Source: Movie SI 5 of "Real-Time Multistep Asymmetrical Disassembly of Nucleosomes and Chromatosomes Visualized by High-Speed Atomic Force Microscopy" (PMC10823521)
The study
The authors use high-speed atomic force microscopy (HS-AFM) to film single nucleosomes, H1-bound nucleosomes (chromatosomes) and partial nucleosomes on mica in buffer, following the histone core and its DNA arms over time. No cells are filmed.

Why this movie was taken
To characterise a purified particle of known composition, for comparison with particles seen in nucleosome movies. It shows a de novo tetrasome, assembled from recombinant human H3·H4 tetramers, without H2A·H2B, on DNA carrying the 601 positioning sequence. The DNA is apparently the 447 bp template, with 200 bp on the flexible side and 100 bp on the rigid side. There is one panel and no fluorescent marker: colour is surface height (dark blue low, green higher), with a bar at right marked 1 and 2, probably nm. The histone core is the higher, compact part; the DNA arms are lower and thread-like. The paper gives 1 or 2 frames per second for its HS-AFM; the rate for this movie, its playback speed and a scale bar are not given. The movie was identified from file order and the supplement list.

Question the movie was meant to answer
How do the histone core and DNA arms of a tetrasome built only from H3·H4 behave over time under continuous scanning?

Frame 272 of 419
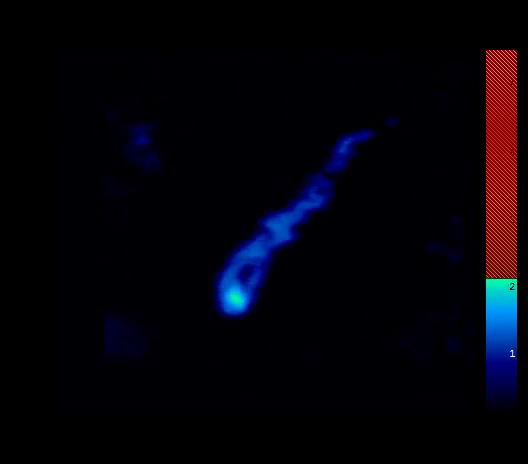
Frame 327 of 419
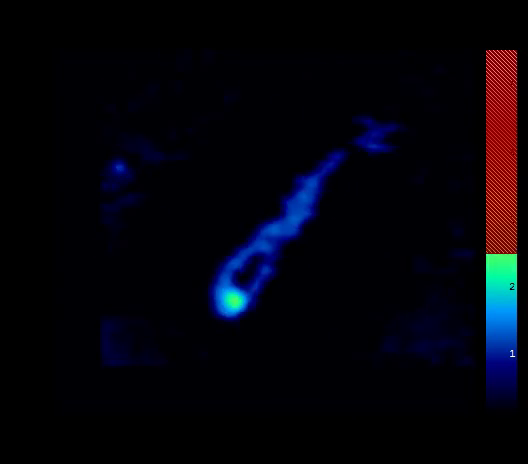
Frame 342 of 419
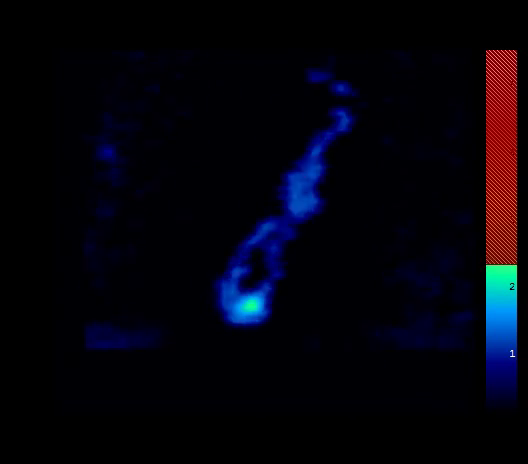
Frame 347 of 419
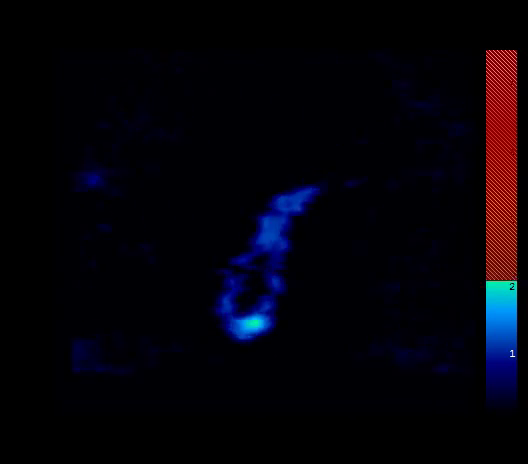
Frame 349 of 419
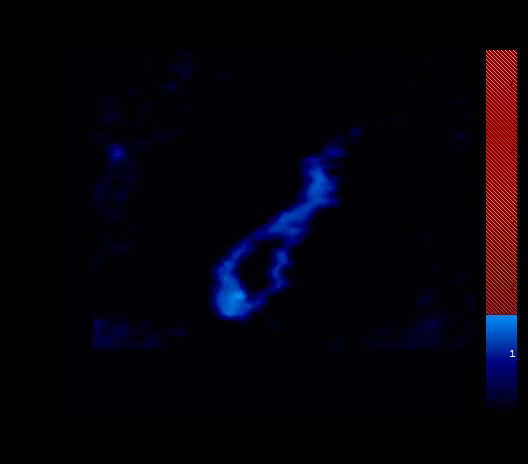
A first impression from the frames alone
A tetramer anchored for more than half the movie becomes mobile after a stepwise loss of core height. Frames: the core stays about 2.5 nm high and fixed at the bend until about frame 262. It falls to about 2.1 nm over five scans, then averages about 2.25 nm. It drops to about 1.6 nm at frame 349, and afterwards appears at the bend and on both strands, averaging about 2.0 nm. DNA height stays near 1 nm throughout, so the change is in the core. Established: 601 strongly favours one histone position. Inference: losing part of the DNA contacts may be a threshold step that frees (H3·H4)2 from its preferred site, so mobility would be gated by partial unwrapping, not by steady slow sliding. The order (shrink first, move later) is the new part.

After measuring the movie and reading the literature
Histone core shrinks twice, then wanders on DNA
In this one molecule (1 of 1) the histone lump on the DNA gets smaller in two steps and visibly wanders only around and after the second; the authors already plot this and explain it as loss of histones, and its cause is untested here.

The tests this claim most needs could not be run: histone content of the core, an end label on the DNA, varied tip force, and more molecules. The order was seen in 1 of 1 molecule here and in 0 of 2 other movies measured.

The claim is that a histone tetramer stays on its favoured site until it loses height, then moves because partial unwrapping frees it.

What is seen: after removing repeated frames (169 scans) the core steps down at frames 264-267 and 347: peak 2.49, 2.22, then 1.97 nm, with matching volume steps. DNA height does not follow. Median core displacement per scan is 3.7, 3.5, then 17.7 px. The core is off its usual place in 19 of 29 late scans, against 4 of 107 early ones, and appears on both sides of the loop.

What goes against the interpretation: after the first step the core stays at the bend for about 32 scans, about 15 of them open enough to tell, so that step did not free it. The second step cannot be placed before movement: the core is already 2.6-2.9 SD off at 342 and 347, and the minimum is at 349. Late cores have equal height at the bend and away from it (p=0.87). While the arms are zipped, the core must look fixed whether or not it slides.

In the hexasome movie the core falls from 3.7 to 2.6 nm yet stays near the loop tip. In the second tetrasome movie two lobes separate and merge without a height step, though their identity is unknown.

The source paper already has the result. Fig. 2D plots three volume levels and shades the second drop; the text reads it as loss of one H3·H4 dimer, after which the other dimer diffuses along the curved DNA. I favour loss of histone mass (about 50%), but the evidence is mixed. Height recovers to 2.3-2.4 nm in several late scans, no departing dimer was seen, and two drops totalling about 64% do not match one clean halving. Unwrapping (20%) and loop opening or surface contact (20%) remain possible.

What is left is small: the first step is plotted but, in the passages read, not discussed, and the figure calls the mover "tetrameric" where the text says a dimer. The movie list and Fig. 2D also differ twofold on frame rate. SI figure pages were read as captions, not viewed.

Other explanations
1. Partial unwrapping of an intact (H3·H4)2 gates mobility (first reader). About 20%. For: reversible height; loop grows. Against: after the first step the core stays at the bend for about 32 scans; about 15 of these allow a fair test (4 with open arms at 274-282, 11 with a loop hole over 200 px), and the core leaves its place at most in the 342 scan. Displaced and at-bend late cores have equal height (1.96 v 1.94 nm, p=0.87). Unwrapping itself was not measured.
2. Loop opening or changed contact with the mica makes the core look smaller and its motion visible. About 20%. For: the hole appears in most scans only from about 317 and grows later; the authors say movement needs separated arms. Against: open arms at 274-282 with no movement.
3. Moving cores look lower because the scan lags. About 5%. Late height v step rho -0.06, p=0.74; the first step brings no extra movement. A weak early link (rho -0.20, p=0.04) goes the other way.
4. Tip, force or display change. About 5%. Fixed height scale and broadly constant DNA height argue against; tip force is not recorded, so not excluded.

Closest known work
Nearest, opened: PMC10823521 (source): same molecule, same drops, same order; it reads the second drop as dimer loss. Left as new: only that an earlier, plotted but unnamed step is not followed by visible movement, in one molecule.
PMC4623960 (opened by passages): tetrasomes flip handedness, proposed by rotation at the H3-H3 interface; shows an intact tetramer can change shape; no height-linked sliding in the passages read.
Abstract openings only: PMC10511241 (HS-AFM tracking of nucleosomes), PMC8564334 (AFM of tetrasomes on 601), PMC8062685 (simulated unwrapping and sliding of full nucleosomes).
Katan et al. 2015, cited by the source for diffusion of tetrasomes, was not found by search and not opened.

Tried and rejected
Display rescaling (fixed height-to-colour map) and repeated frames (removed). Motion blur (no late correlation). Low height linked to displacement in the late phase (none, p=0.87). Upper-left marker as drift reference (too faint and unstable; used the particle's own axis instead). Hexasome movie: height falls, core stays near loop tip, 27±3 px; a different particle, so not a strict control. Movie 6: peak 2.5-2.6 nm over the movie, lobes about 30 px apart until about frame 260; brief dips to 1.7 nm occur when the core is cut by the field edge, and lobe identity is unknown, so it is weak evidence.
Tests that could not be run: histone content, end-labelled contour position, varied tip force on tetrasomes, and more tetrasomes with open arms.

